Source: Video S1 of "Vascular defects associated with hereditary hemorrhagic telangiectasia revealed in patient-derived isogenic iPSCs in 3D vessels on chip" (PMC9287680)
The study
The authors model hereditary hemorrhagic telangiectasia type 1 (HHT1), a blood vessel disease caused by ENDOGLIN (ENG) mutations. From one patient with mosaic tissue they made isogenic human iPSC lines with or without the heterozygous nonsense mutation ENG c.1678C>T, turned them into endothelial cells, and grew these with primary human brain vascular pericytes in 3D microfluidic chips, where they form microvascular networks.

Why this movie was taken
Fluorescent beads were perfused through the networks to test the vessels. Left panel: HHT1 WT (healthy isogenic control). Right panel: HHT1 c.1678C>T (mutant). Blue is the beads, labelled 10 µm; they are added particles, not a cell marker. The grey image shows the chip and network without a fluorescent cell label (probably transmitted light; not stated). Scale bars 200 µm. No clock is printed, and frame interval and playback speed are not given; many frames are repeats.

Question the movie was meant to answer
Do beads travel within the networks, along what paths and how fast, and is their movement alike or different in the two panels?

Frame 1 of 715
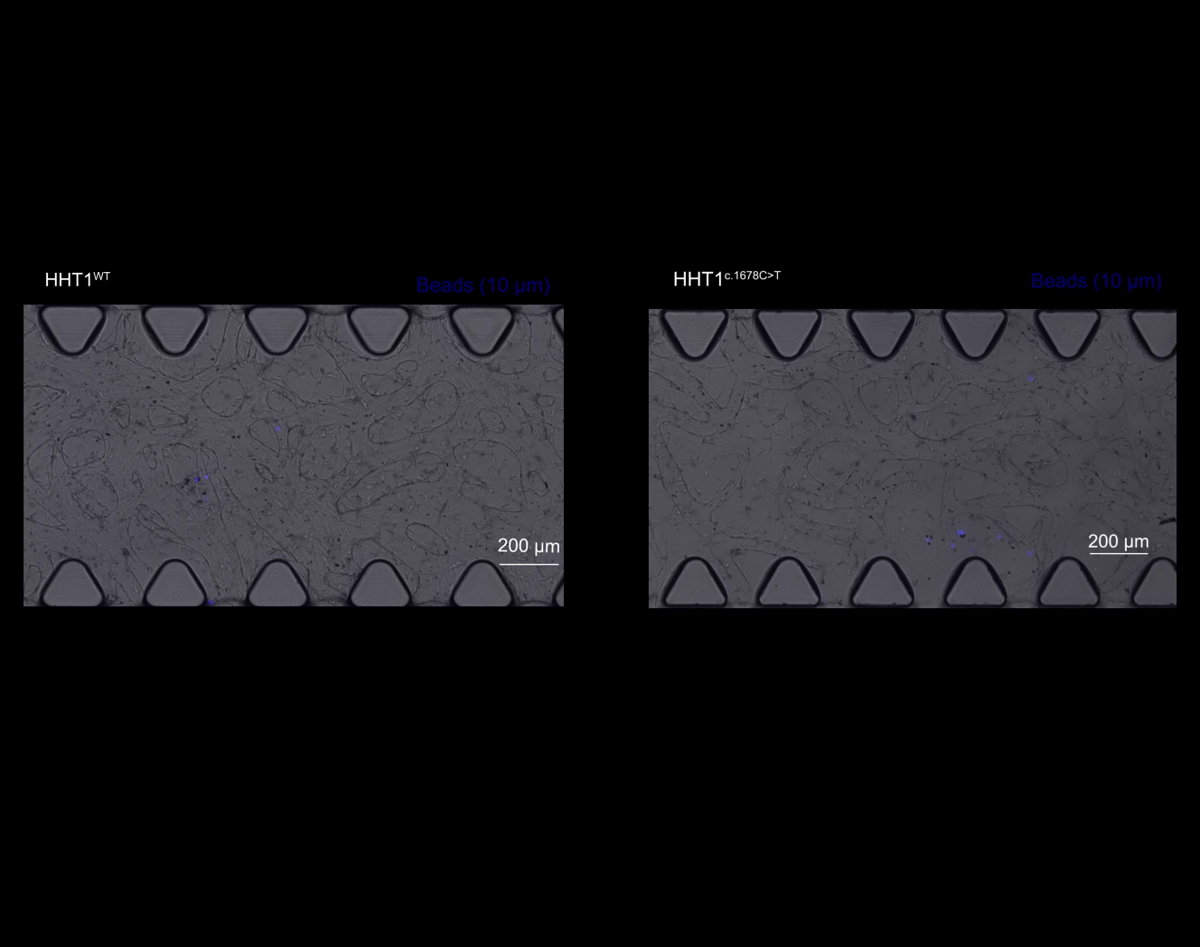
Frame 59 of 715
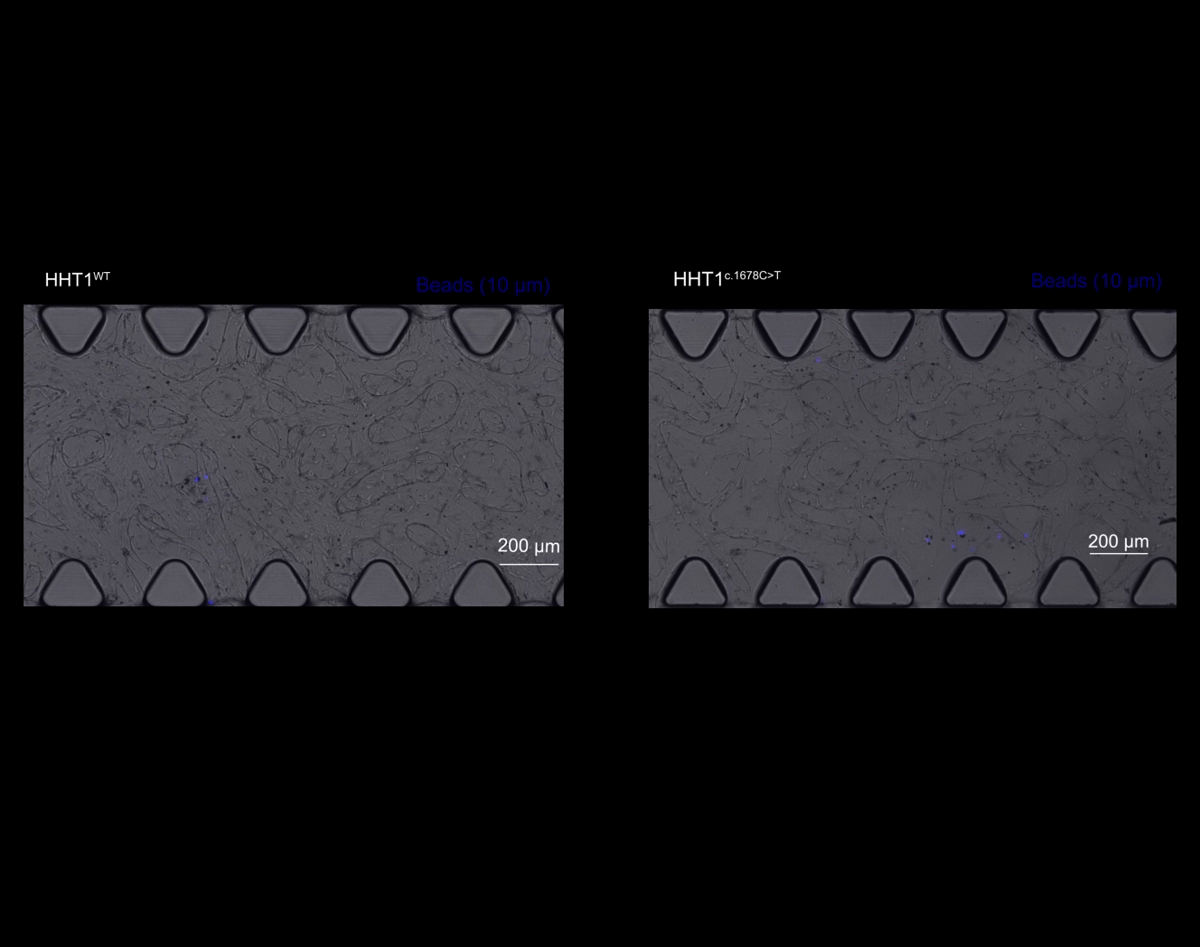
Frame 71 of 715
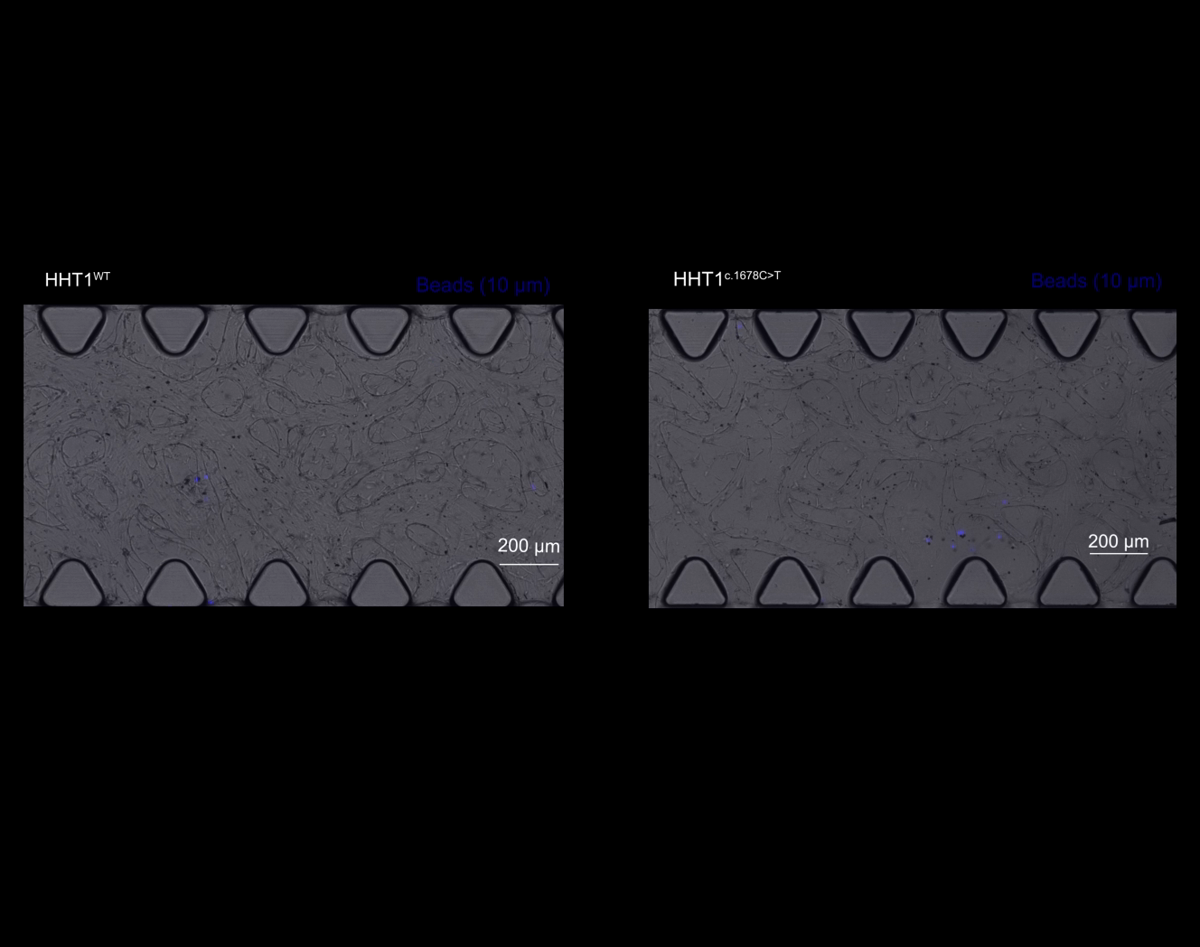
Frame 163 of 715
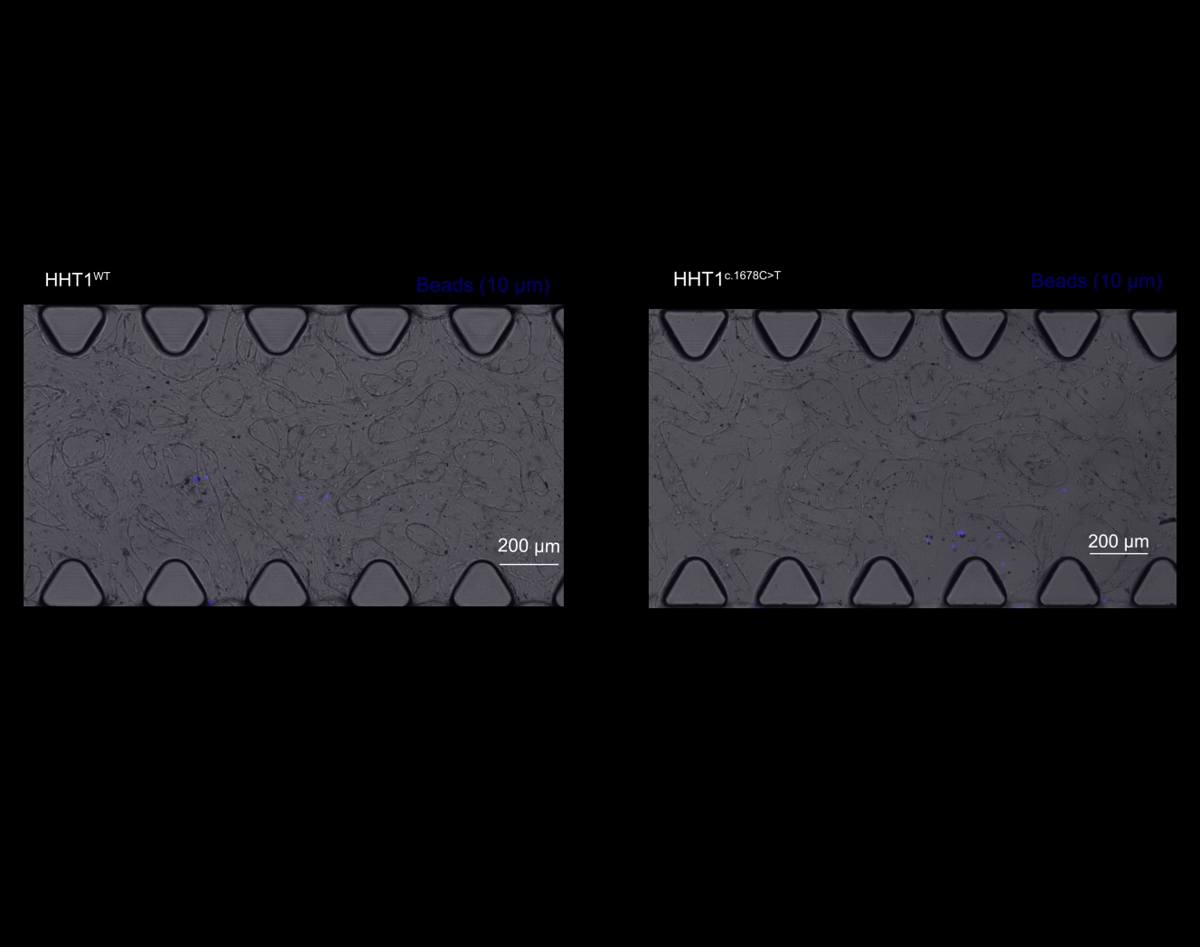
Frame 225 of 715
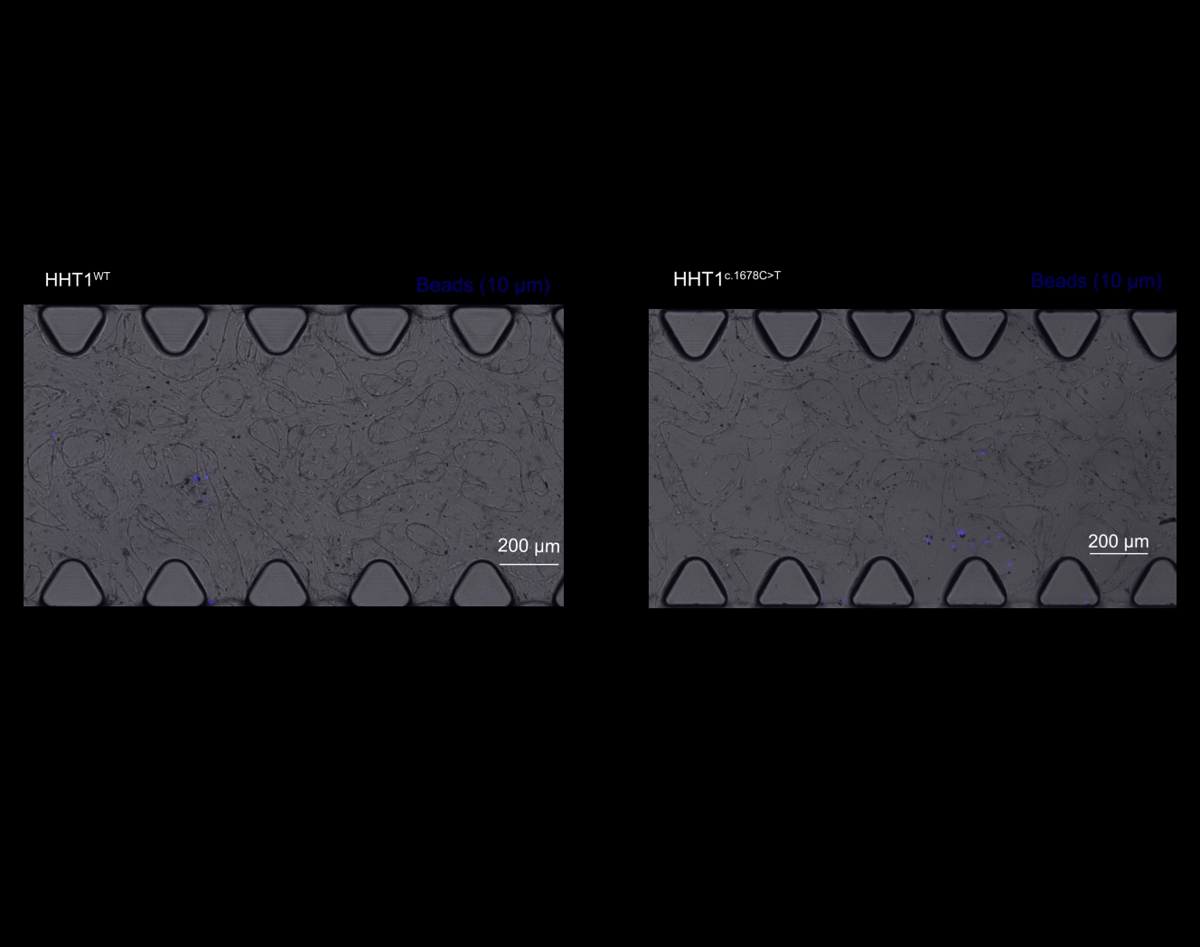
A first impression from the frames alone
Mutant perfusion is funnelled through one visible inlet and one shared outlet, while the WT network is fed through many. Frames: about 30 WT beads rise through six lower gaps. About six mutant beads enter through one lower gap, although many others pass along the mutant's lower channel, so low bead supply alone does not easily explain it. Every mutant bead followed to exit leaves by the same upper gap, whether it came from the lower inlet or the far end. Knowledge: few parallel openings raise network resistance, and flow concentrates in the best-connected path. Inference: the mutant network, outwardly as extensive as the WT, may have poor connection (anastomosis) to the channels rather than too few vessels. That defect would not show in outline images. One dominant route also loosely resembles preferential shunting, but this movie cannot link it to malformation.

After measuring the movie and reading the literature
Mutant vessel network fed by one visible entrance
In the one mutant chip filmed, all of about seven tracer beads seen entering the vessel network from the lower channel used a single visible gap, while in the one healthy chip at least 26 entries were spread over all six visible gaps; whether the mutation causes this is untested.

What cannot be tested comes first. The movie shows one chip per genotype, and no other material in the paper shows a row of gaps, so a link to the ENG mutation is untested. Openings were not imaged.

A network of small vessels grown in a gel is fed only where it opens into the channels beside it, through gaps between posts. Beads show which gaps let flow in. The reported pattern is real. A strict automatic count finds 26 entries in the healthy chip, over six of six visible lower gaps, and five of five in the mutant chip at one gap, unchanged at three detection thresholds. Adding one late entry and one bead already inside gives seven of seven at that gap. Random sets of seven healthy entries use about four gaps, so too few counted beads do not explain the difference between these two chips.

Low supply is also a poor explanation: at least four beads pass three other mutant gaps without entering. The few channel beads measured are not slower beside the mutant. Six of six beads at rest inside the mutant gel lie just within the one inlet.

Several measurements limit the story. Three of the six mutant beads that reached the exit gap came from beyond the right edge, so 'one inlet' holds only for this view. About four of seven entrants stop or nearly stop just inside, where few cell outlines are seen, so the inlet may be a gel void that drains into vessels. All five mutant exits share one gap, but about half the healthy exits do too, making that part weak (p≈0.03). The slow, winding route gives no support to a shunt. The paper reports lower density, diameter and cell number in the mutant, which conflicts with 'outwardly as extensive' and could itself mean fewer openings.

I infer that entry in this chip is limited at the gel border. Ordinary chip variation is a strong rival, since the field is a small part of the channel and pericyte seeding varied between experiments.

The authors report slower beads and reduced flow, not entry sites, and no figure I opened plots them. The nearest work, PMC6944695, already scores the fraction of pores with a vessel and shows it can change without a significant change in density. What remains new is one ENG-mutant chip with one-gap entry: a new case of a known kind, worth a blind count of open gaps in replicate chips.

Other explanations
1. Ordinary chip or position variation in how many gaps open, unrelated to ENG. For: one chip each; pore connection is variable in similar chips (PMC6944695); pericyte seeding differed between experiments. Against: nothing available tests it. 0.45 that this alone explains the contrast.

2. A generally thinner, sparser mutant network, as the authors report, with fewer openings as one consequence. For: Fig 2C. Against: density and openings were not measured in this chip. Overlaps with the best explanation; 0.3 as main cause.

3. Gel defect or void at the 1020 gap acting as an accidental inlet. For: beads fan out on parallel smooth tracks, slow and stop. Against: about 3 of 7 cross into vessels and exit; WT beads also collect in one spot. 0.3 as a contributor.

4. Openings too narrow for beads while fluid still enters. For: movie labels the beads 10 µm. Against: mean mutant vessel diameters are about 40-65 µm, but openings were not measured. 0.2.

5. Lower driving pressure or later filming of the mutant. Could explain slowness, not one-gap entry. Channel beads not slower, though few and of unknown height. 0.1 for the entry pattern.

6. Too few beads. Unlikely for the three gaps passed by at least 4 beads.

7. Shunt-like remodelling. No wide direct conduit seen; the route is slow and winding. 0.05.
(Rivals overlap, so values do not sum to 1.)

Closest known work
PMC6944695 (opened, passages), the nearest for the defect. Fibrin chips: fraction of 54 device pores with a vessel is scored. Pericyte-only co-culture had fewer anastomoses with lower density and diameter than fibroblast co-culture; added HGF improved anastomoses without a significant change in density or diameter. Same: border connection varies and can change apart from network extent. Differs: no ENG or HHT, and scored by morphology, not by bead entry.

PMC9287680 (source; opened). Same movie; reports slower beads, not entry sites.

PMC11213165 (opened, passages; preprint). ALK1-knockdown chip: wide shunts carry flow and neighbours stop, in 63.2% of induced versus 11.1% of control networks. Concentrated flow is similar; gene, geometry and flow differ.

PMC8452600 (opened, passages). Parent protocol; networks perfusable by 10 µm beads; no count of perfused gaps in passages read.

PMC6970547, PMC10245139 (search results only, not opened). Endoglin loss in mouse and zebrafish.

LEFT AS NEW: only that one ENG-mutant chip shows one-gap bead entry beside one WT chip with six-gap entry.

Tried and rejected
Low bead supply as sole cause: at least four beads pass three other mutant gaps.
Detector bias or threshold choice: the strict count is unchanged at three thresholds and finds all six WT gaps. It misses some entries seen by eye (5 of 7 mutant, including one inside before filming; 26 of about 35 WT).
Repeated or frozen frames: positions change at every kept step, every second file frame.
Slow mutant channel flow: not seen, on few beads.
Not established: equal visibility of the channel strip. The mutant crop shows slightly more of the channel, so passing WT beads may be hidden; entry fraction per passing bead was therefore not compared between genotypes.
Scale: post spacing 102.3 px (WT) and 93.5 px (mutant) but both bars 58 px, so if post pitch is shared one bar is about 9% off.
Automatic tracks sometimes joined different beads or broke at high speed.

